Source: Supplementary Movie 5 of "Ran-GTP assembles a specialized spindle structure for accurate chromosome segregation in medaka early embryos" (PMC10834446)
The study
The authors film dividing medaka (Oryzias latipes) embryos and test what the Ran-GTP pathway, which depends on the chromatin-bound protein RCC1, does in spindle assembly and chromosome segregation, using an auxin-inducible degron (AID2) to remove proteins.

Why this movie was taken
It is a knockdown test. The embryo is homozygous for endogenous RCC1 tagged with mAID-mClover-3xFLAG (RCC1-mACF, green). At the one-cell stage it was injected with mRNA encoding OsTIR1(F74G)-P2A-mCherry-histone H2B and kept in 5-Ph-IAA, a combination designed to degrade the tagged RCC1. mCherry-H2B (magenta) marks chromosomes and also indicates that the injected mRNA is being expressed. Single panel, green and magenta merged; live spinning-disc confocal, maximum-intensity projections of z-sections. The printed clock runs from 1 to 120 min over 40 frames, about 3 min apart. Scale bar 100 µm.

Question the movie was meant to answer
How do the RCC1 signal, the nuclei and chromosomes, and the cell divisions behave over time under this treatment?

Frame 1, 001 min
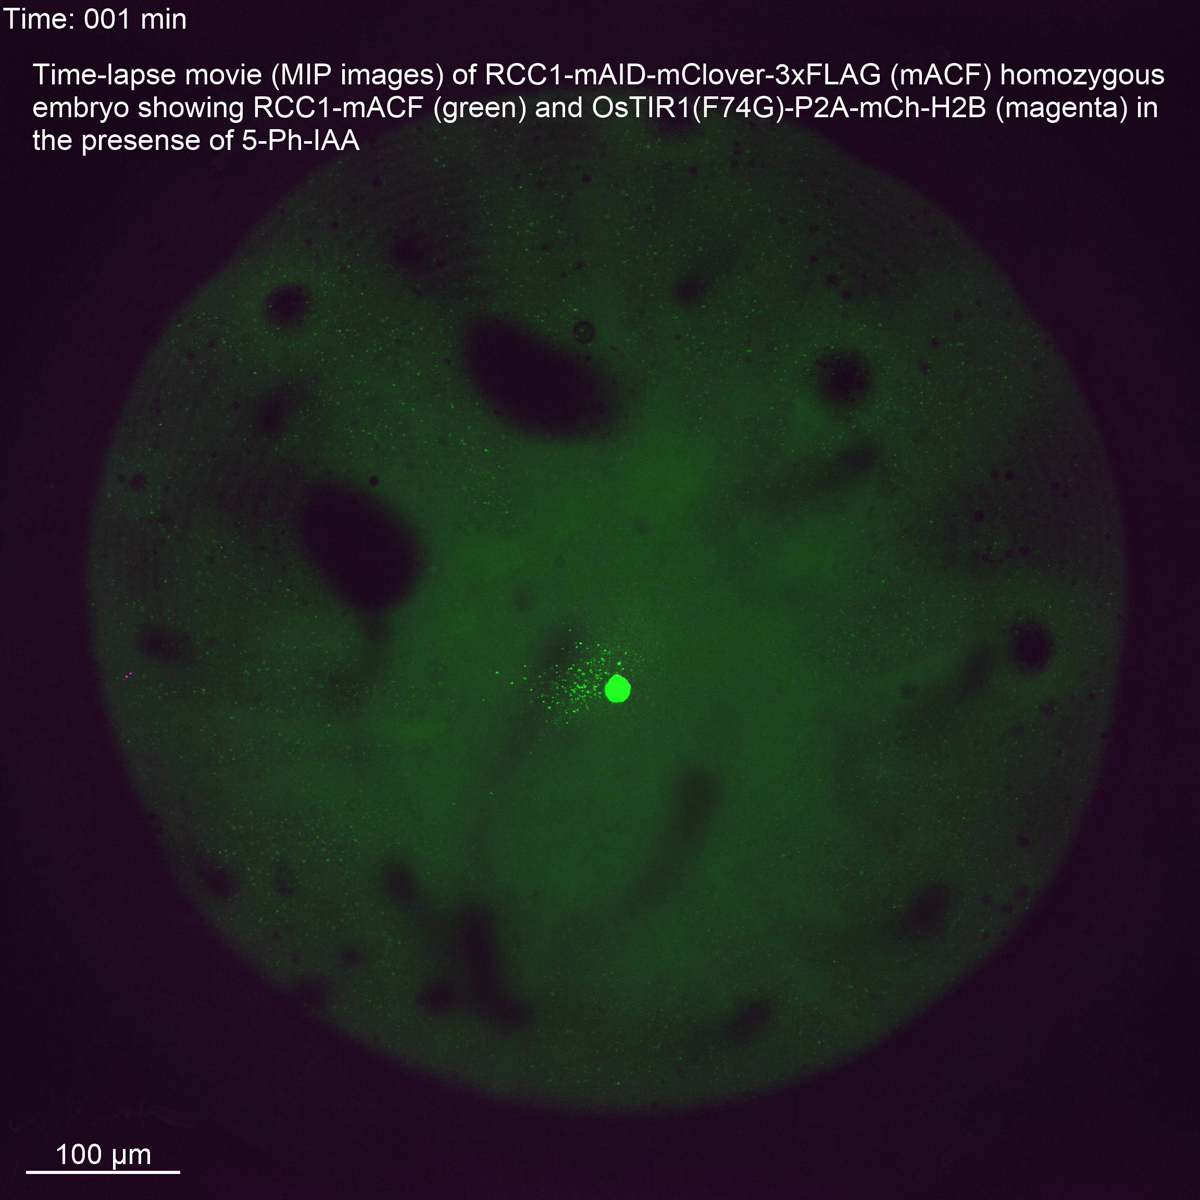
The embryo is still one undivided cell: its disc of cytoplasm shows no cleavage furrow, and the dark rounded gaps are probably oil droplets or yolk inclusions. RCC1-mACF is concentrated in one smooth round body about 16 µm across, most simply an interphase nucleus, either zygotic or a pronucleus, with a weaker haze through the cytoplasm that may combine maternal RCC1 and autofluorescence. The cluster of small puncta beside it is unexplained; they could be RCC1-containing particles or fluorescent granules.

RCC1 is known from other systems to bind chromatin and load GTP onto Ran. In interphase this sustains nuclear import, and in mitosis Ran-GTP near chromosomes releases spindle assembly factors from importins. Early fish embryos cycle rapidly on maternal stores, with large cells and little transcription, so how much their spindles rely on this signal is an open question here.

The experiment should remove RCC1 through OsTIR1(F74G), which with 5-Ph-IAA directs mAID-tagged protein to the proteasome. That requires translation of the injected mRNA first. No mCherry-H2B is yet evident in the nucleus, so little reporter has accumulated, and the strong nuclear RCC1 signal shows that depletion has not yet taken effect. This is effectively the starting state.

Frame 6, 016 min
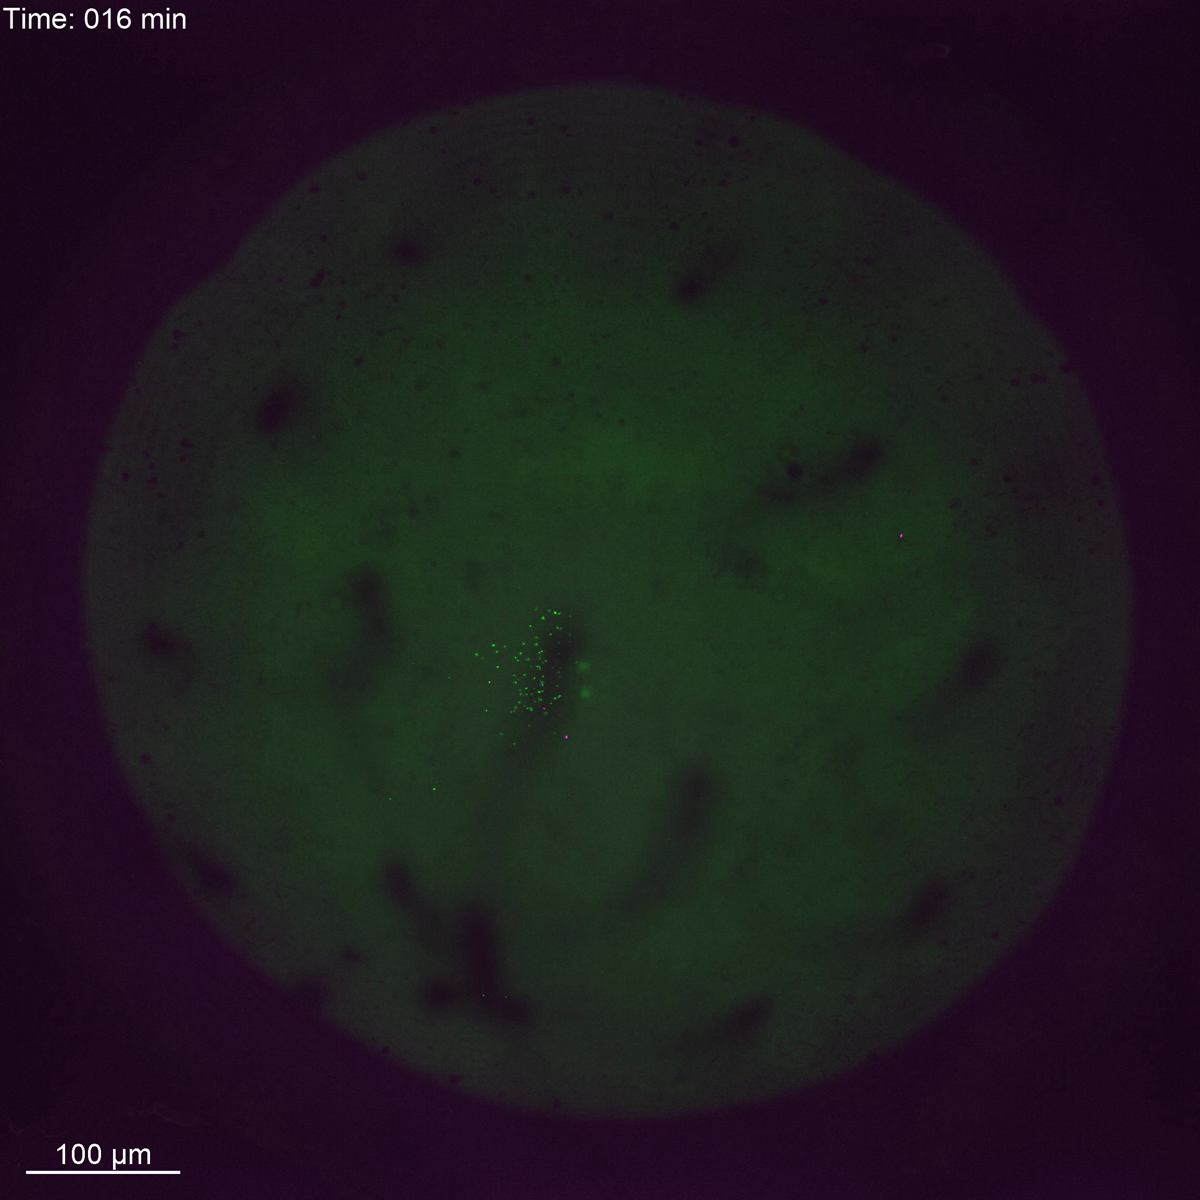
The embryo has entered its first mitosis and appears to have split its chromosomes, while the RCC1 it can be seen to hold on them weakens sharply. The round nucleus lengthens slightly by 4 min, then contracts into a small, irregular body by 7 to 10 min, as expected if the envelope breaks down and chromatin condenses. By 13 min RCC1-mACF marks a short bar, probably a metaphase plate. By 16 min two faint, blurred spots lie about 17 µm apart, perpendicular to that bar, which fits anaphase. This single body dividing in two favours a zygotic nucleus over a lone pronucleus.

Envelope breakdown can release nucleoplasmic RCC1. The further drop from plate to separated chromosomes comes within 3 min, while the cytoplasmic signal barely changes, so chromosomes leaving the focal range are a likelier reason than degradation. In the study's embryo carrying RCC1-mCherry without a degron, the label stays bright on separating chromosomes. The cytoplasm has dimmed by about a fifth since the start, which early degradation or bleaching could explain. The neighbouring puncta thin out but persist, so they may not be RCC1. Chromosomal mCherry-H2B is not evident, and no furrow has formed. Because some RCC1 remained at the plate, this division does not test its complete absence.

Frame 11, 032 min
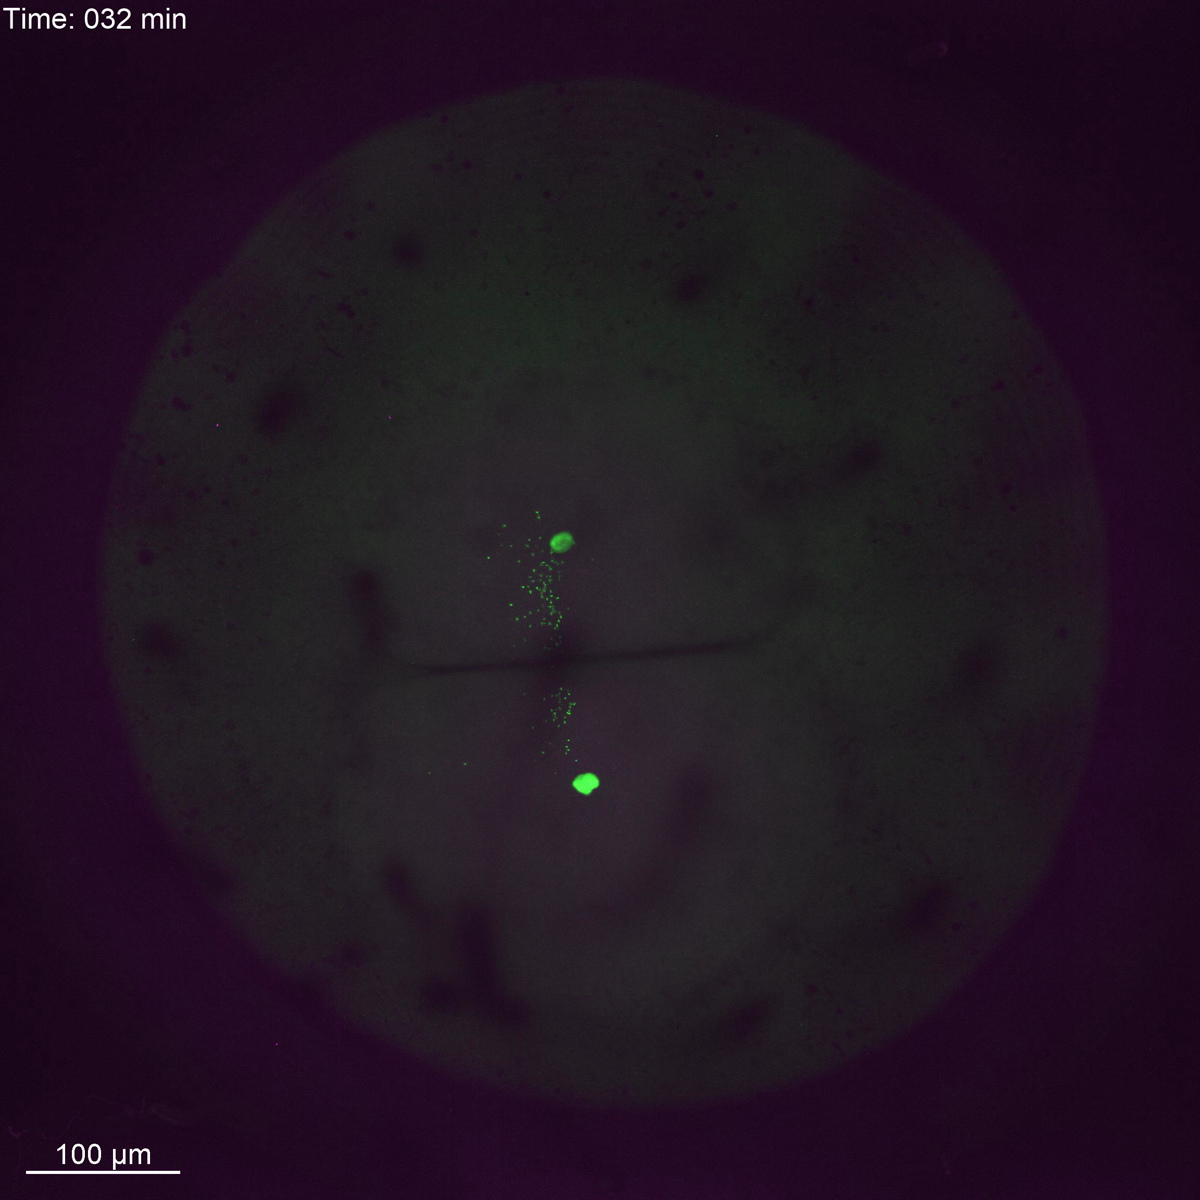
The embryo completes its first chromosome separation, rebuilds two daughter nuclei and begins to cleave. The sister chromatin masses move from about 17 to 80 µm apart by 22 min, then slow to about 160 µm; such distances probably reflect transport by large asters beyond spindle elongation. A furrow appears faintly at 26 min and sharpens midway between the nuclei, perpendicular to their axis. The puncta divide into groups on both sides, perhaps as granules carried by aster microtubules.

RCC1-mACF rises abruptly in both daughters by 26 min, and they enlarge with slightly lobed outlines, fitting envelope reassembly and renewed import. The embryo therefore still holds ample RCC1. Yet the cytoplasmic signal fades too widely for two small nuclei to account for it, so degradation is probable, with bleaching possible. Cytoplasmic mCherry is rising, and a weak mCherry-H2B signal enters the brighter nucleus by 29 min and grows by 32 min, so the injected mRNA is being translated and this nucleus is importing its product. OsTIR1, made from the same mRNA, is presumably present too. The nuclei's unequal brightness may reflect depth.

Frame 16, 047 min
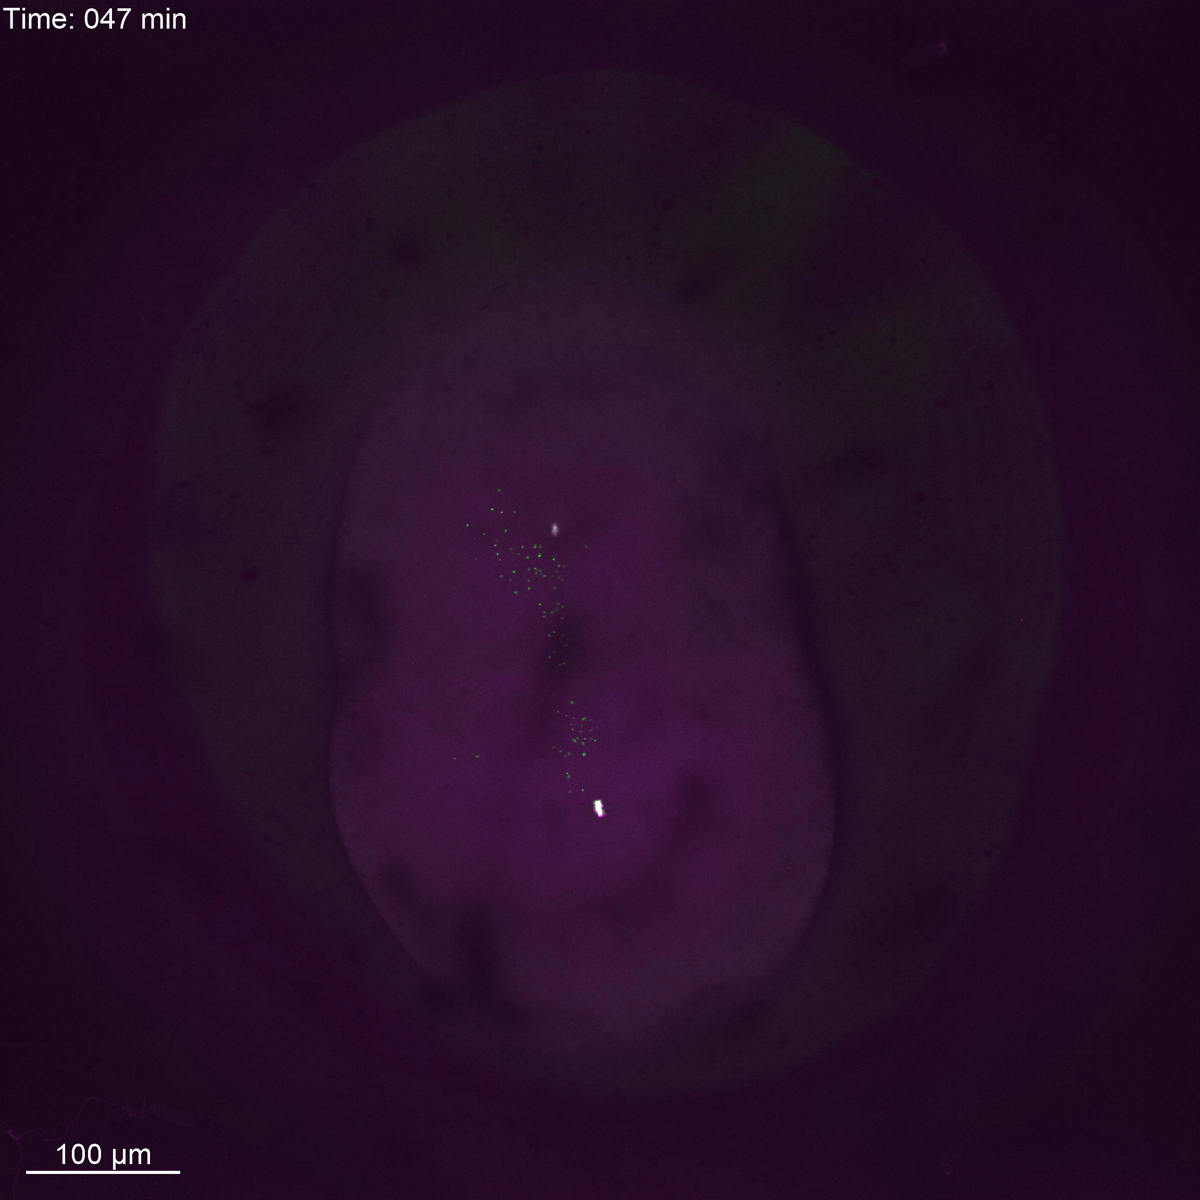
Both blastomeres enter their second mitosis while still carrying RCC1, even though the degron factor is now probably being made. In the brighter daughter nucleus mCherry-H2B more than doubles between 32 and 41 min while total RCC1-mACF falls by roughly 40%; the dimmer nucleus changes the same way. The nuclei turn granular by 41 min, as expected of condensing chromatin. Both contract sharply by 44 min, fitting envelope breakdown, and by 47 min the brighter nucleus has become a short bar about 14 by 8 µm, probably a metaphase plate, about 34 min after the first. Its long axis lies along the first division axis, predicting a second spindle at right angles to the first.

RCC1 falls while the nuclei are still intact, which mitotic dispersal cannot explain. In the study's embryo without a degron, total nuclear RCC1-mCherry stays level over the same phase. Degradation is therefore likely, though bleaching may add. The overlap at the plate shows that RCC1 persists on chromosomes, so depletion is incomplete.

The cells round up on either side of the furrow by 41 min, then the furrow fades and the notches smooth out by 47 min. The blastomeres are probably flattening together, but partial regression cannot be excluded.

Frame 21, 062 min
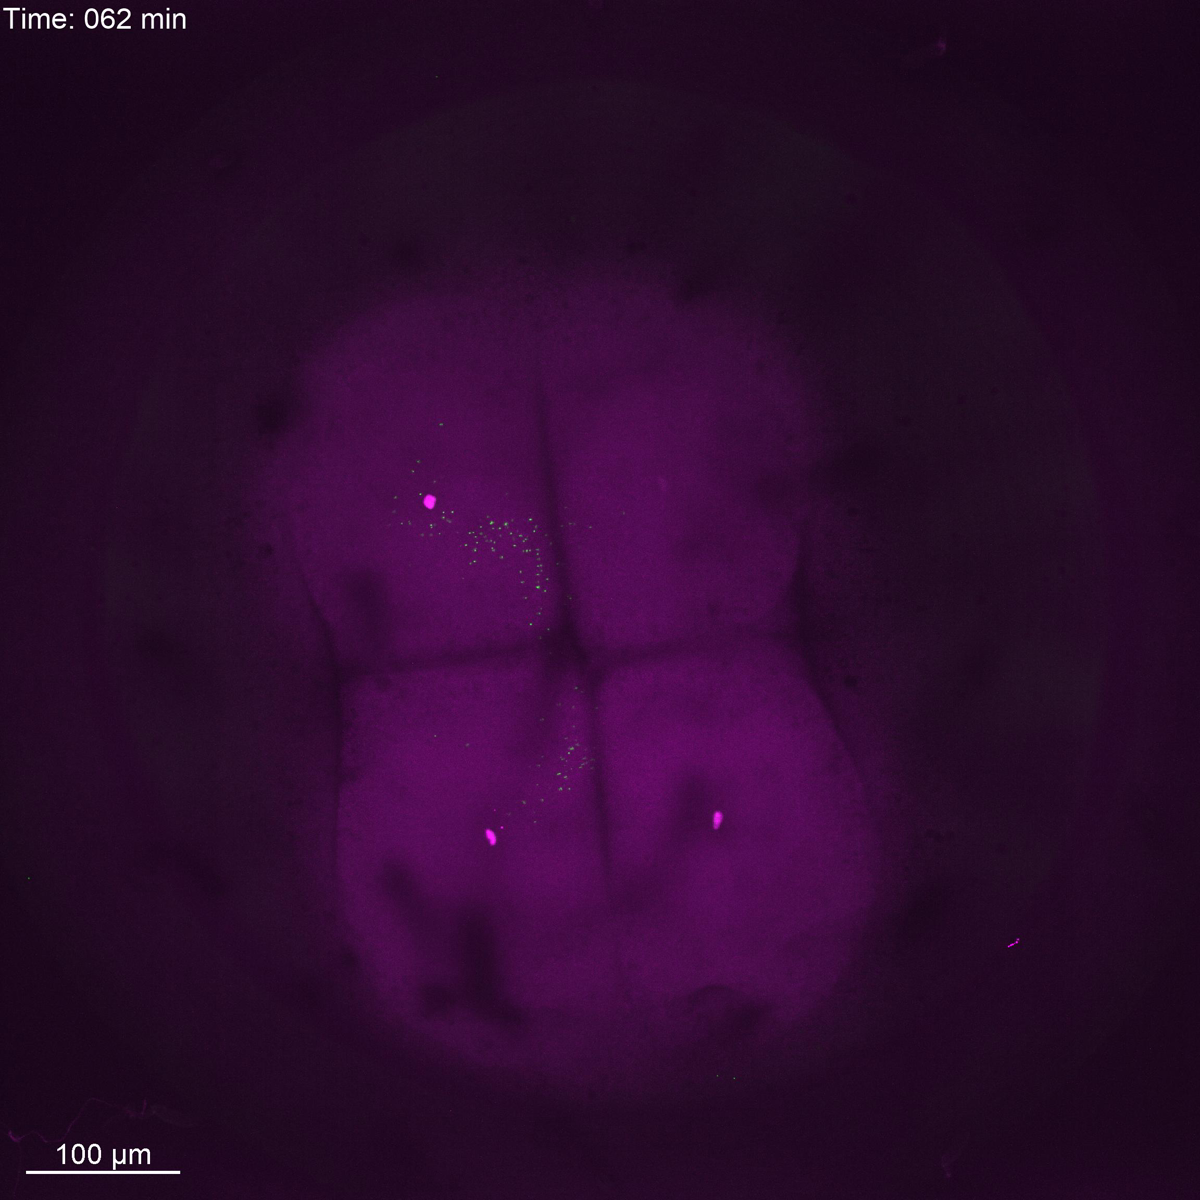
The embryo completes its second mitosis and cleaves into four cells while RCC1 drops below visible detection on its chromatin. RCC1-mACF still overlaps mCherry-H2B on the plate at 50 min. By 53 min sister chromatin has split at right angles to the first division axis, and it moves from about 23 to 148 µm apart by 62 min, with no obvious bridge. RCC1 remains on the separating sisters but fades from 53 to 59 min while their mCherry-H2B stays bright. The other blastomere shows one clear daughter and only a very faint partner at similar spacing; depth is likelier than chromosome loss.

The first furrow returns at 56 min and crosses the new ones by 62 min, so the earlier fading was not lasting regression.

After the first division, daughters regained RCC1 within about 10 min of anaphase; now, 9 min after anaphase began, they show almost pure mCherry-H2B, strong evidence for depletion. Rising cytoplasmic mCherry fits continued translation of the OsTIR1 mRNA. The persistent puncta are probably autofluorescent granules. Because RCC1 was present at metaphase and early anaphase, the next spindle is the better test.

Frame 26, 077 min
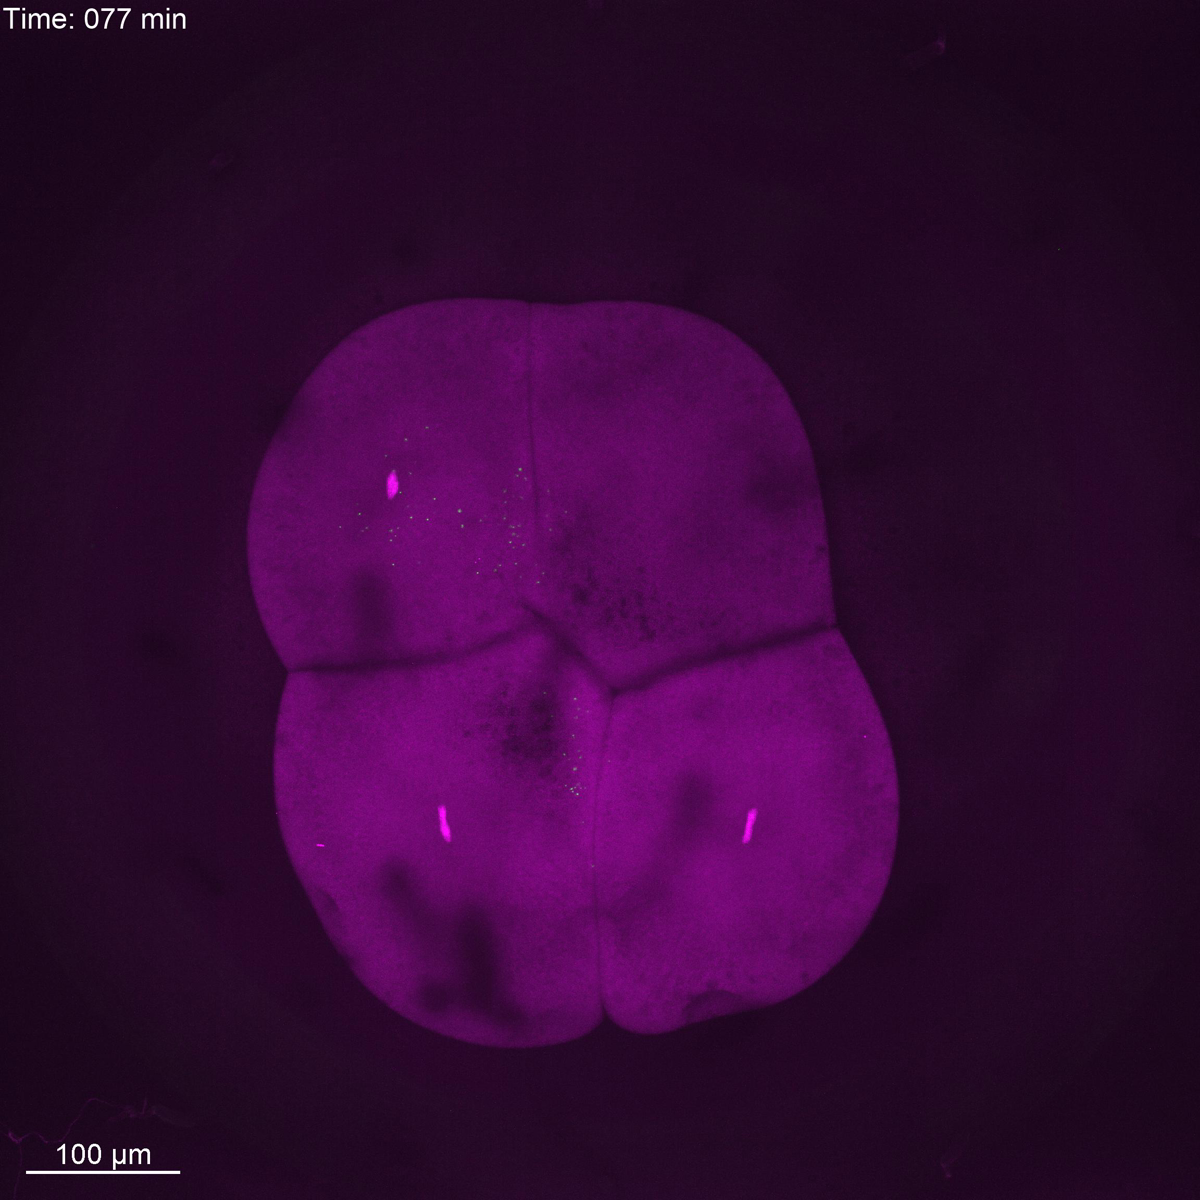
The four blastomeres complete cleavage on schedule, but their daughter chromatin does not rebuild large round nuclei. After the first division, daughters with RCC1 swelled to about 250 µm² in projection; here the mCherry-H2B masses, without detectable RCC1-mACF, roughly double but reach only about 130 to 140 µm² by 77 min. In the study's embryo with functioning RCC1, four-cell nuclei reach about 230 to 280 µm². This fits failed Ran-GTP-driven nuclear import, envelope assembly or chromatin decondensation, though the envelope itself is unlabelled. Chromatin still gains some mCherry-H2B, so histone loading is not fully blocked.

In the two cells sharing one side of the first furrow, chromatin stretches gradually from about 12 to 24 µm and stays about 7 µm wide, at right angles to the second division axis. This is the expected third spindle axis. The nuclei of that comparison embryo also lengthen this way between two microtubule foci, but stay about 14 µm wide, so separating centrosomes may be pulling normally on undersized nuclei or poorly enclosed chromatin. The third visible mass also becomes pointed at both ends; the fourth cell's chromatin remains unresolved.

Furrows deepen and cells round up by 68 to 71 min, then flatten together by 77 min, much as before the last mitosis, so the cortical cycle continues. Cytoplasmic mCherry keeps rising, fitting translation and perhaps poor import.

